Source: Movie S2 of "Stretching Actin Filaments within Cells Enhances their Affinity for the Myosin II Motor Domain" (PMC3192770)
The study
The authors ask whether the myosin II motor domain (S1) binds equally to all actin filaments in living Dictyostelium discoideum cells or prefers some of them. They express GFP-tagged S1 carrying mutations that raise its affinity for actin in the presence of ATP, and look at where it goes.

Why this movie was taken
It is part of the basic description of the probe in live cells. Wild-type (AX2) cells express GFP-L596S S1, a motor domain without the myosin II tail; a companion movie shows S1 without the mutation. The cells were starved; the methods give 8–10 h in phosphate buffer to obtain chemotactic cells. The single greyscale channel is GFP, so brightness shows where the probe is; total actin is not labelled. Live confocal imaging with a 100× objective, one panel. The field is 85 µm wide; playback is 105× real speed. The frame interval is not stated, and no clock or scale bar is visible in the frames supplied.

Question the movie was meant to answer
Where is the mutant motor domain found in live starved cells, and how does its distribution relate to cell shape and movement?

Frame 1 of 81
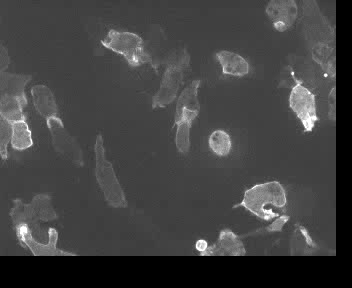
These are starved Dictyostelium amoebae, which crawl by polymerising actin into a pseudopod at the front while the cortex, a thin actin meshwork under the membrane, contracts at the sides and rear. Full-length myosin II assembles into filaments through its tail and normally concentrates in that rear cortex. The probe, GFP-L596S S1, has no tail, so it cannot join those filaments by self-assembly; enrichment should mainly reflect its motor domain holding on to actin, which the mutation strengthens in the presence of ATP. The experiment asks whether it holds all actin equally.

Already the probe is uneven. It fills the cytoplasm, leaving dark vacuole-like compartments, and lines the cortex of many cells. Several cells also carry a dense patch at one end, and the indented cell holds one beside its concavity. The small rounded cell, by contrast, has mostly diffuse probe and no strong pole. Many cells are elongated, and some touch end to end, as expected of aggregation-competent cells, with probe concentrated near some contacts.

Overall brightness differs between cells, probably through expression level, so comparisons within one cell are safer. One frame cannot tell front from rear, and without a total-actin label a bright patch could be preferred filaments or simply more actin or thicker cytoplasm.

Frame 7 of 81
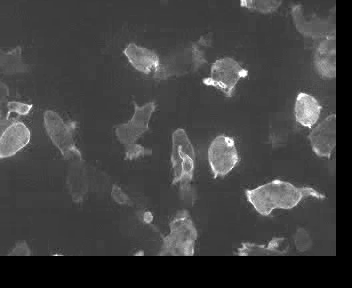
The cells are rebuilding their surface actin within a few frames, and the probe follows. The rounded cell was almost uniform at first. It put out tiny spikes, then bright folds and a ring at its edge, and is now larger and less round, with dense patches at several places. It is probably ruffling or forming cup-like protrusions as it spreads, though a shift in focal plane could add to the size change. Its neighbour nearer the pair gained, lost and regained similar bright knobs.

In the indented cell, the patch beside the concavity soon went and the concavity opened to a shallow notch, while bright protrusions appeared at its ends. That patch was therefore transient, not a fixed pole.

Meanwhile the paired cells on the opposite side moved along their shared axis, keeping probe concentrated near their contact; overlap leaves unclear whether this belongs to the follower's front or the leader's rear. So motor-domain enrichment here is not confined to one rear cortex, but the folded, actin-rich edges may simply hold more actin.

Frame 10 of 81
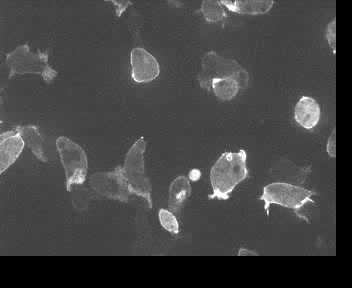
Several cells are now clearly crawling, so front and rear can be told apart. The elongated cell beside the ring-bearing one moves steadily away from its smooth end, which must be its rear. There the probe forms only a thin cortical line, while most sits in a folded structure toward the leading half. The fold shortens from a long convoluted line into a compact clump, probably a ruffle or cup collapsing or leaving the focal plane.

In the end-to-end pair, the trailing cell advances the same way, and the patch near the contact now lies inside its leading end; this favours the follower's front over the leader's rear.

The ring-bearing cell switches sites, from a side spike to ruffles along that flank, then a broad, probe-rich crown at one end. The upper elongated cell loses its knobs, leaving a smooth rim. The motor domain thus also labels active protrusions here, though their actin is probably dense and folded, so this does not measure preference.

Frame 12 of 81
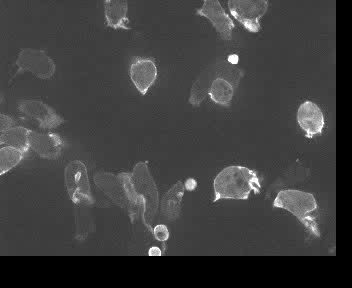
The cells keep moving their protrusive actin to new sites, and the probe goes with it. The ring-bearing cell first spreads its end crown into ruffles along the lower edge, then raises a deep, probe-rich fringe on the flank facing its neighbour. Only a small bright corner persists near the old crown, so that crown was no lasting front.

That neighbour started with spikes at both ends. One extension lengthens and then broadens into a folded protrusion, while the opposite spike shortens into a compact bright patch, probably as one site outcompetes the other. Because the patch replaces a spike, it could be a collapsing protrusion or a contracting rear.

The end-to-end pair's trailing cell advances with folds still inside its front, supporting the earlier assignment. Many cells shift the same way by unequal amounts, perhaps following a shared cue, although field drift may contribute. Dense or folded actin could still explain the enrichment.

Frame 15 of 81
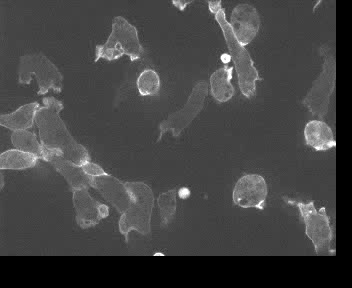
Many of the cells are migrating in one direction and linking into a chain, as aggregating Dictyostelium do when they follow cAMP; the cAMP is inferred here. Rounded cells and small bright bodies barely shift while elongated cells travel far, so field drift cannot explain the common movement noted earlier.

The polarity is clear in the cell entering from the upper edge: its leading edge carries probe-rich ruffles and small rings, probably cups or macropinosomes, while its rear is dim with a thin rim. The dim central cell likewise advances behind a forked, spiky front.

The ring-bearing cell withdraws its fringe and rounds up, leaving a thin cortical line before a small new spike appears. Its neighbour's body flows into the folded extension, confirming that end as the front. The opposite patch briefly forks, then becomes a ragged, probe-bearing tail. Enrichment therefore occurs at both ends, strongest where the surface is folded, and local actin amount remains unresolved.

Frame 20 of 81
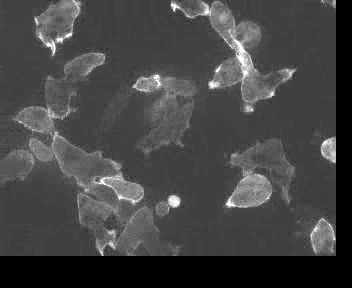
The cells are swapping fronts, and the probe's richest site moves between opposite ends. The upper-edge cell that led with ruffles and rings loses them and forms spikes, then a bright patch, at its other end. It nevertheless keeps travelling away from that end, far more than the small bright bodies shift, so this patch sits at its rear. It fades as the cell goes on, perhaps as a contractile tail relaxes.

Active protrusions are labelled too. The fresh cell entering nearby advances behind a spiky, probe-rich edge. The stretched cell opposite grows a flank spike into a fan, then an arm with probe at its tip, while probe also brightens where its narrow rear meets other cells; overlap may add there. The small cell beside it replaces knobs at one end with a ringed protrusion at the other.

The ring-bearing cell relocates its patch repeatedly before tapering to one bright tip, front or rear unclear. Local actin density could still explain all these sites.

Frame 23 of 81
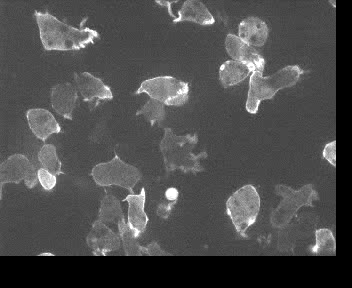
The cells are starting protrusions at several sites, keeping some and withdrawing others, and the motor domain follows each attempt. The isolated teardrop cell shows this best. Its single bright tip erupts into a ruffled crown, the crown resolves into separate probe-rich projections, and these mostly retract, leaving a rounder cell with a thin cortical line and small patches. That tip was thus at a protrusive region, not a lasting contractile tail.

The spiky-edged upper cell turns instead. Its lower ruffles give way to a tapered arm on one flank, which broadens into a folded front while the old edge smooths to a thin line. The small knobbed cell enlarges behind a ringed front with a pointed opposite end, though part of the growth may be movement into focus. In the cluster, the Y-shaped cell extends a second arm; its bright end knob fades while the arm persists.

Probe therefore accumulates only briefly at these sites, faster than cell shape as a whole is lost. This probably reflects actin turnover and rapid motor rebinding, but folded membrane and actin density remain alternatives.

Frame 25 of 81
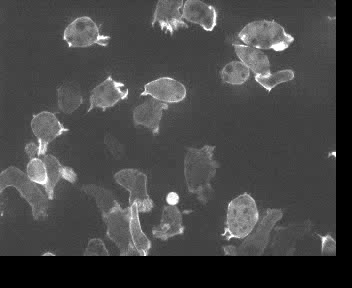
The cells are retracting arms and ruffles as readily as they extend them, and the motor domain marks both phases. In the cluster, the Y-shaped cell withdraws its downward arm. The arm, first outlined by a thin cortical line, shortens into a compact, probe-dense knob, then disappears into a small corner. So that enrichment came with retraction, probably as cortex and its actin were compacted by contraction, rather than new protrusion.

The ruffled cell beyond the cluster shows another outcome: its folded front is lost within one frame, leaving a smooth thin rim and no lasting knob. Conversely, the round cell at the cluster's top, nearly uniform before, raises a bright crown on one side, then elongates with dense patches at both ends. The spiky-fronted upper cell pulls up its broad rear and rounds, keeping probe-rich spikes ahead and a thin cortical line behind.

The probe thus reports cortical reorganisation generally; whether it prefers contracting actin or just denser actin remains open.

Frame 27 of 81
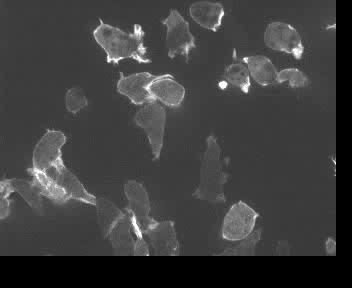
One cell makes contact with its neighbour by way of its probe-rich front. Its ruffles reach the narrow end of the cell ahead, build a dense, knobbly patch where they meet, then flatten into thin lines partly wrapping that neighbour. The patch is thus lost as the surfaces press together, probably because ruffles collapse and their actin disassembles, though overlap at the contact hides whose actin is labelled.

During contact, a probe-lined ring appears inside the arriving cell and is gone by the next frame. It is probably an actin-coated macropinosome shedding its coat, but could have left focus.

The nearly round upper cell shows sustained protrusion instead: its forked spike spreads into a folded, branching front and the body follows, with mostly thin cortex behind. In the small cluster opposite, a large cell's broad bright end shrinks to a compact tip as its body rounds, probably another retraction. Enrichment again marks both gain and loss of protrusions.

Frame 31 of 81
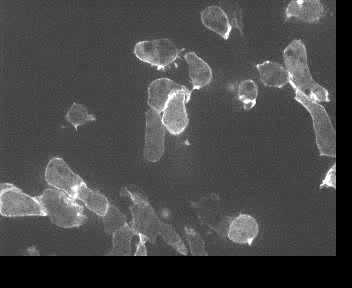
The cells are replacing ruffled fronts with smoother outlines while continuing to travel, so the motor domain's distribution shifts toward the cortex. The upper cell's branching front, which I called sustained, vanishes by the next frame. Its body keeps advancing, rounds into an oval and ends with a brighter cortical line along its rear. This rear enrichment occurs without obvious folding, so folded membrane explains it less easily. Probably the rear cortex is contracting, but denser actin could still account for it, and sharper contrast in the last frame exaggerates thin rims.

The dim cell beside it flattens its ruffled front, then tapers to a probe-rich point touching the central cluster. There, the cell ahead turns, raises a ruffled crown at its new leading end and smooths it into a cortical outline.

Opposite, a small cell elongates and travels away while its neighbour follows, bringing a ring-bearing front against its narrow rear. This is the head-to-tail arrangement expected in streaming, with probe at both sides of the junction.

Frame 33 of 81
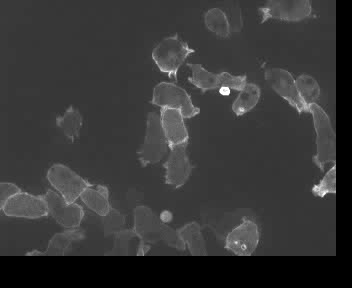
Two cells appear to be turning probe-rich surface cups into internal compartments, as in macropinocytosis. The small ring-bearing cell narrows its open fold to a loop at one tip, then shows a compact bright ring just inside that tip. The round cell near the stream raises looped ruffles from a single spike, then loses them, and a small ring and a bright dot appear inside the same region as it spreads. This favours the macropinosome reading, with the motor domain probably bound to actin still coating the new vesicles. However, one focal plane cannot prove closure, and wild-type cells starved for 6 h take up less fluid by macropinocytosis than freshly starved ones (PMC10056890), so circular ruffles that fold back remain possible.

In the central cluster, a dim, spiky cell appears beyond the bright one, probably rising into focus or emerging from beneath it. The bright cell's ruffles flatten, leaving straight, probe-lined contacts at both ends; the cortices of both partners may add there. The overall dimming in the last frame affects cells and background alike and is probably display scaling, not probe release.

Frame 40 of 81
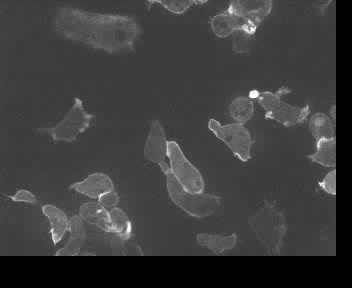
A cell in the central cluster is turning out of its line and repolarising, which separates front from rear cleanly. The cluster's upper cell loses its side knob and rounds up, then sends a dim, broad arm with a probe-rich ruffled tip away from its neighbours. Its body flows into the arm, leaving a narrow, knob-like tail. The probe lines this smooth tail more strongly than most of the cell's sides, while the ruffled front later flattens to a short bright edge. This supports enrichment in a probably contracting rear cortex without ruffles, though the curved, narrow tail may also have denser actin.

The isolated dim cell also polarises, with probe along a ragged edge opposite a faint tail. In the small cell with an internal ring, the ring is gone within two frames, as are the spots in the round cell near the stream. Coat shedding fits, but focus could contribute. The small cell then becomes round, vacuolated and thin-rimmed.

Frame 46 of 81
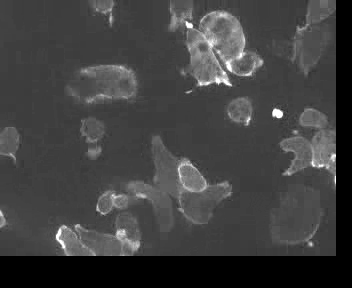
The cell that left the central line splits its front and rejoins other cells, so the probe follows a choice between competing protrusions. Its ruffled edge forms a ring, then opens into two probe-rich arms; one reaches the cluster ahead, the body follows, and the ruffles give way to a mostly thin rim. It ends crescent-shaped, with two arms pointing back from the contact.

The neighbouring cell with a bright body at its rear also loses its ruffles, becoming a smooth oval, and tows that body before leaving it behind. Such bodies are therefore poor drift references; the almost stationary round cell is better, and it too raises brief probe patches at its edge.

In the central cluster, a bright contact line condenses into a knob and vanishes, while the bright cell shortens to an oval with an evenly lined cortex. Contraction is likely, though overlap and focus could contribute. Near the upper edge, a cell advances behind a broad, spiky, probe-rich front, so protrusive actin still binds probe strongly.

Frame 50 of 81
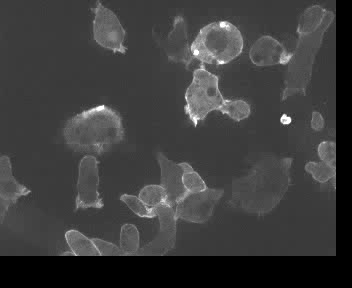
The cells are breaking old contacts and making new ones while crawling, and the probe marks both protruding fronts and a trailing edge. In the upper cluster, the spiky-fronted cell keeps its leading spikes as it pulls away from the large cell, leaving a thin strand behind, probably a retraction fibre or adhesive tether. Its front narrows, and its flank meets the almost stationary round cell through a probe-lined bridge.

The third member of that cluster crawls off behind a ruffle, then rounds, its ruffle condensed into a knob touching the next cell. The large cell also rounds; a crown and flank ruffles collapse into compact bright patches, suggesting local actin remnants.

The broad oval cell is the most informative: its body moves toward the elongated cell below, yet probe builds into a bristly arc on its trailing side. Rear contraction with retraction fibres is likely. That neighbour meanwhile advances behind two probe-rich prongs, so dense actin at either end could explain the enrichment.

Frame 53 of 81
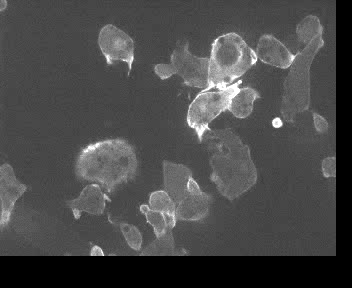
The large vacuolated cell breaks its roundness and protrudes toward the spiky-fronted cell below. One of its bottom patches appears to be where a probe-rich knob grows out, so that patch was probably a new protrusion starting rather than the actin remnant I suggested. Within a frame the knob opens into a looped crown, then flattens against the neighbour as the body stretches into a wedge behind it. A ring-shaped projection on its flank shrinks and reopens, probably a small cup.

The spiky-fronted cell loses the thin strand that tied it to the large cell and rounds its rear. Its bridge to the small round cell instead thickens into dense knobs, which merge into a bright contact; overlap hides whose actin this is. Its front stays spiky and probe-rich.

The broad oval cell keeps advancing until it touches the pronged cell, with probe still lining its trailing edge. That persistence, against the crown's rapid change, supports a stable rear cortex, probably contracting, though actin density remains unmeasured.

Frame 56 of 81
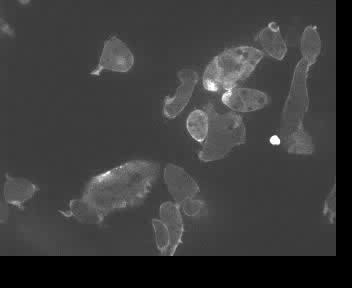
The cells are breaking out of the cluster, and one separation helps show whose actin lined a contact. The spiky-fronted cell loses its spikes, pulls away and becomes a smooth oval with an evenly lined cortex. The bright contact material stays with its former partners, so most of it was probably theirs. The small partner elongates with a dense patch at the contact end. The large cell rounds up, then stretches, as a separate knob at its lower end becomes a compact patch; whether that end is front or rear is unclear.

Beside it, the dim cell chooses between two protrusions. Its side knob disappears while a spiky arm lengthens, and the body follows into a smooth-ended tube with one remaining flank fold. The upper oval cell leaves its neighbour as a crown opposite narrows to a probe-lined ring, probably a cup.

The broad oval cell keeps its trailing arc while its leading margin ruffles. This supports a durable rear cortex alongside short-lived protrusions, although actin density remains unmeasured.

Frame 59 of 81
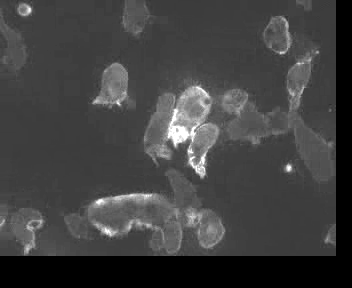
The large vacuolated cell now shows its polarity: the probe-dense lower end opens into blades, then a thick ruffled mass, and the body follows. The patch I could not assign was therefore at the front. Its opposite end carries a thin cortical line with fine hairs, probably retraction fibres.

The smooth oval cell repolarises fastest. From an almost even cortex it forms a small point, erupts one frame later into a crown, then stretches behind a folded, probe-rich front. New actin assembly probably recruits the motor domain there, since the rest of its cortex stays thin. The dim tube-shaped cell and the isolated cell advance the same way behind ruffles, while the ringed cell stays almost in place as its cup becomes a crown and then a thin rim. Drift alone cannot explain this, so a shared cue is plausible.

The broad cell keeps its trailing arc, near four times as bright as its interior, and its concave leading margin now brightens too, to nearly three times the interior. Strong binding thus occurs at both ends, and actin density remains unmeasured.

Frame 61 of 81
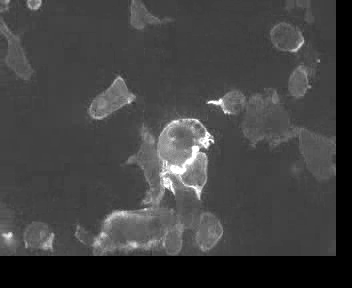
The large vacuolated cell runs its front into the neighbouring oval cell and stops elongating. Its ruffled mass first shrinks to a ring-like fold as the two flanks meet. One frame later the cell is round, with a thick, probe-dense band along the contact, a new crown at one edge of it and blades at the other. The blocked front has probably split around the obstacle. The band is probably mostly this cell's own actin, because the neighbour has lost its folds and keeps a thin rim and pointed tip, but overlap may add brightness.

The isolated cell turns by choosing between protrusions: one corner of its ruffled front becomes an arm, the body follows, and the new front is smooth and thinly lined. A probe-bearing corner stays behind. The large cell's former small partner, meanwhile, builds a thin, dense spike within two frames.

The broad cell advances with its trailing arc still about three times as bright as its interior, whereas the probe at its leading margin falls back from its brief peak. The rear enrichment therefore outlasts the front's.

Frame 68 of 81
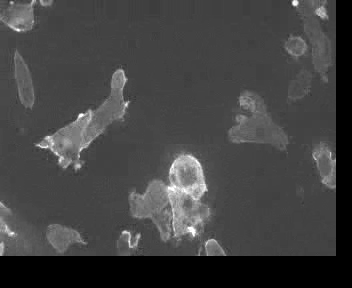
The large vacuolated cell's blocked front is replaced by a rounded body lying between its neighbours. The thick probe band gathers at one gap and extends prongs; then a probe-lined lobe with dark vacuoles fills that place as the round cell above it shrinks. The lobe could be a prong that swelled with cytoplasm, or the oval neighbour spreading under the contact. The second is more likely, because the neighbour is no longer seen separately and a probe-lined boundary persists between lobe and round cell. The round cell's growing haze suggests that it is lifting off rather than emptying. The dense band thins to a line, probably because protrusive actin disassembles; a compact patch remains at the lobe's far end.

The isolated cell acquires a follower, whose ruffled front reaches its rear and smooths into a thinly lined contact. The leader's smooth front then turns ragged and breaks into several probe-rich projections.

The large cell's former small partner loses its spike to edge folds, then compact patches, then a thin rim, before overlapping a new arm of the dim neighbour.

The broad cell's trailing arc stays thick and continuous until the cell leaves the field.

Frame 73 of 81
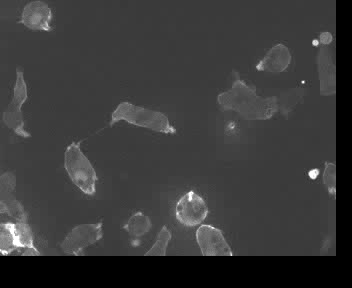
The end-to-end pair breaks up because both partners repolarise. The leader's several projections dwindle to a clump on one flank; it then elongates that way, with probe at the tip. The follower loses the front that met it, builds a probe-rich protrusion at its former rear and moves off in reverse. A very thin strand still joins them, probably a membrane tether with little actin, since its probe signal is faint. The probe-rich end is thus reassigned as polarity flips.

In the cluster, the lobe separates as a cell with its own closed cortex and a ruffled far end, so it was probably the oval neighbour all along, although fission of the vacuolated cell is not excluded. The vacuolated cell above it, now small and round, forms small probe-lined rings, probably cups, disappears for one frame, probably out of focus, and returns with a dense spike.

The small round cell near the upper edge ruffles, then becomes a teardrop with one compact knob, front or rear unclear. Actin density remains unmeasured.

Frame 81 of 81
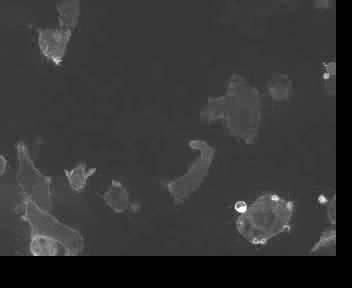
The follower of the broken pair holds its reversed polarity as it turns sharply, and the probe marks its new rear more than its new front. It first shrinks, partly perhaps by leaving focus, then pushes out a broad, dim lobe. Behind the lobe trails a narrow, smooth tail, on the side that had faced its partner, about four times as bright as the body. One frame later the body bends and the tail has faded to body level, before the cell swings into a hook; this fits a contracting rear cortex that relaxes. A former front has thus become a probe-dense rear without ruffles. The leader hardly travels: its tether vanishes, it rounds with a thin rim, then raises two bright prongs.

The vacuolated cell does the opposite. Its spike site shifts to one flank, becomes a dense cap and then a pointed front with a ring, probably a cup. The cell advances and spreads behind many ruffles, which one frame later are compact patches and loops.

The movie thus ends with enrichment in both short-lived protrusions and some smooth rears. Without total actin, it cannot show which filaments the motor prefers.

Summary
Starved Dictyostelium amoebae crawl by building actin protrusions at one end while the cortex contracts elsewhere. The tailless motor domain binds this actin without assembling into myosin filaments. The frame interval is unknown, so times are frame numbers.

From the start the probe filled the cytoplasm, lined many cortices and formed dense patches (frame 1). These patches moved within a few frames as ruffles, spikes and crowns appeared and collapsed (frames 7–25). By frame 15 many cells travelled one way and touched end to end, consistent with streaming toward cAMP, which was not measured; the shared direction persisted to the end. Probe-lined rings suggested macropinocytosis (frames 27–33). Some smooth rears and retracting arms also became enriched (frames 20, 25, 31, 40), and one broad cell kept a trailing arc about three to five times brighter than its interior from about frame 49 to 63. Later, cells left their clusters, met obstacles and repolarised (frames 56–73). At the end, a cell that had reversed trailed a dense tail that soon dimmed, while another spread behind ruffles (frames 73–81).

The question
The movie answers this largely. The mutant motor domain is found in the cytoplasm, the cortex and brief, dense surface patches. Its distribution follows shape and movement: it labels extending fronts and ruffles (frames 10, 15, 59), retracting arms (frame 25), and some smooth rears and tails (frames 31, 40, 49–63, 78). It is therefore not restricted to the rear, and other rears carry only a thin line (frames 10, 59). In the companion movie, S1 without the mutation is almost evenly diffuse: its outer edge averages about 0.4 of the interior brightness, against about 0.9 here. Thicker cytoplasm or overlap alone therefore cannot make this pattern; it depends on the mutation, presumably through tighter actin binding. Rear enrichment without ruffles is compatible with preference for contracting cortex, but total actin is unlabelled here, so preference is not shown.

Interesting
1. The broad cell's trailing arc outlasted most protrusive patches (frames 49–63), and a reversed cell's old front side became a dense tail (frame 78). Rear filaments under tension might bind the motor more strongly, or the cortex might simply be denser. The companion aspiration movie, with mCherry-actin, favours an effect beyond actin amount: as the sucked-in lobe withdrew, probe at its tip reached about twice the level of the lobe's shaft, while actin rose at most about 1.4-fold. However, free projections there also had more probe than actin, and soluble actin blunts the comparison. I am sure of the arc, but only moderately of its cause. Next, measure the probe/actin ratio at rears of freely crawling cells, with and without myosin II inhibition.

2. Probe-lined rings appeared inside cells and vanished within about one or two frames (frames 27, 33–40). New macropinosomes may be shedding actin, although starvation reduces such uptake (PMC10056890). I am moderately unsure, because focus could mimic loss. Use fluid-phase dextran, an actin marker and fast z-stacks.

3. Cells meeting neighbours often lost or rebuilt their ruffles (frames 27, 53, 61, 68), and both members of one pair repolarised as they separated (frame 73). Contact may locally redirect actin assembly, though a changing cAMP cue could do the same. I am moderately sure of the response, but not of its cause. Mix differently coloured cells, image Ras or PIP3 reporters, and compare contacts under uniform cAMP or in adhesion mutants.

